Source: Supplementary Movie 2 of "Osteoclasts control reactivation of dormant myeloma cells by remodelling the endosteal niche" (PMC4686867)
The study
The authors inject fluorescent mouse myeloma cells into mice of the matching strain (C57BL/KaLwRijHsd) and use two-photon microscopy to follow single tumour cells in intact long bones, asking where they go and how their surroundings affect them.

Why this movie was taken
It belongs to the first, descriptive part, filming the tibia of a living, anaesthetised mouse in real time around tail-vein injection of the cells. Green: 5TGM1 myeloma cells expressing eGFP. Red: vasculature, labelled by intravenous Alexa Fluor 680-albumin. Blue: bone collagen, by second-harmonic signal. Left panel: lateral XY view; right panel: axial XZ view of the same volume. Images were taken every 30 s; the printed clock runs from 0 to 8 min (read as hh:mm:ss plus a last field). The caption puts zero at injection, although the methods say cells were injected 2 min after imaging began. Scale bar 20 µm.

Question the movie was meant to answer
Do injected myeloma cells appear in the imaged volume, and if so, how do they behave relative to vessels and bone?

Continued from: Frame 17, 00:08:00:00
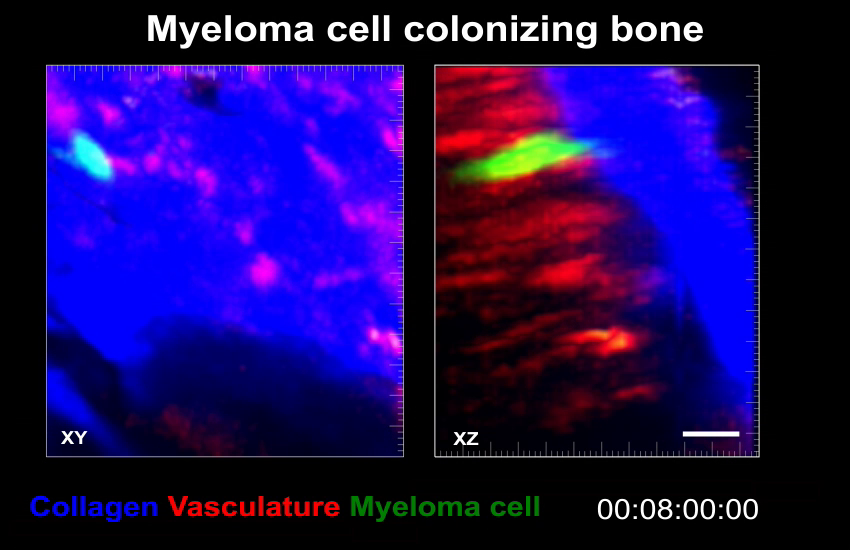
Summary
Blood perfuses the tibial marrow through thin-walled sinusoids beside the collagen-rich bone, so a circulating tumour cell can slow here through adhesion or tight fit. From 0:00 to 3:30 albumin-filled spaces kept their broad arrangement while their signal climbed, and no distinct eGFP-positive cell was visible. A myeloma cell appeared at 4:00, almost certainly delivered by blood, and stayed at 4:30 while freely moving blood would have swept it away. It elongated at 5:00, then shifted and shortened by 6:00. A thin, bulb-ended extension lay ahead of it at 6:30, and the bulk lay there by 7:00. A second extension lay ahead at 7:30, and the body followed by 8:00. Assuming one cell throughout, it was displaced nearly 60 µm laterally after 4:30, while nearby plasma spaces moved only a few micrometres. Its speed suggests blood pressure helped push a deformable cell through narrow spaces, though active crawling may contribute. By the end its tapered tip overlapped the collagen outline in the axial projection.

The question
The movie answers partly. One myeloma cell clearly appears: none is recognisable through 3:30, and one is present from 4:00 to 8:00. That is four minutes after injection by the caption, or about two by the methods. In the companion movie of circulation, about an hour after injection, a cell is bright at one time point and mostly gone 30 s later, so this cell lingers much longer than that one. It pauses (4:00–4:30), changes shape, and moves in steps (6:30–8:00). Its blood-borne arrival favours a vessel, but in the lateral view it overlaps strong albumin only at 7:30 and 8:00; earlier axial overlap came from a neighbouring patch. Its tip overlaps collagen at the end, but the axial view pools bone from the whole field, so contact is unproven. No vessel wall is resolved, so exit is not shown. Despite the on-screen title, colonisation is not shown: that needs retention over days. One cell cannot give a frequency.

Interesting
1. Twice, a thin leading extension appeared before the bulk was found there (6:30–7:00, 7:30–8:00). This could be squeezing through constrictions, amoeboid movement, or a quick slip caught while depth planes were being recorded, since the extension lay in bone-facing planes offset abruptly from the rest. I am sure of the positions, unsure of the shape and cause. Faster imaging with an actin reporter, flow tracers and brief flow reduction could separate them.

2. The final approach may owe much to geometry. The cell travelled along the sloping wall while its centre moved somewhat deeper; the collagen outline slopes toward it, so the distance between them along depth fell from about 30 to 18 µm. This may mean passive channelling rather than attraction to bone. Confidence is moderate, given depth blur and projection. Three-dimensional tracking with CXCR4 blockade, compared with inert beads of similar size and stiffness, would test it.

3. Albumin signal rose through the movie, beginning before the cell arrived. One marrow patch roughly doubled by 8:00, initially dark lower marrow gained signal, and so did the outer bone, where small points with albumin and eGFP-channel signal also appeared late. Collagen signal stayed level, so general brightening is unlikely. Slow sinusoidal leakage is plausible, since 70-kDa dextran reportedly leaks into marrow with time [PMC7156750], but continued vascular filling or a change in one channel could explain it; confidence in the cause is low. Larger dextrans, an endothelial label and uninjected controls would help.

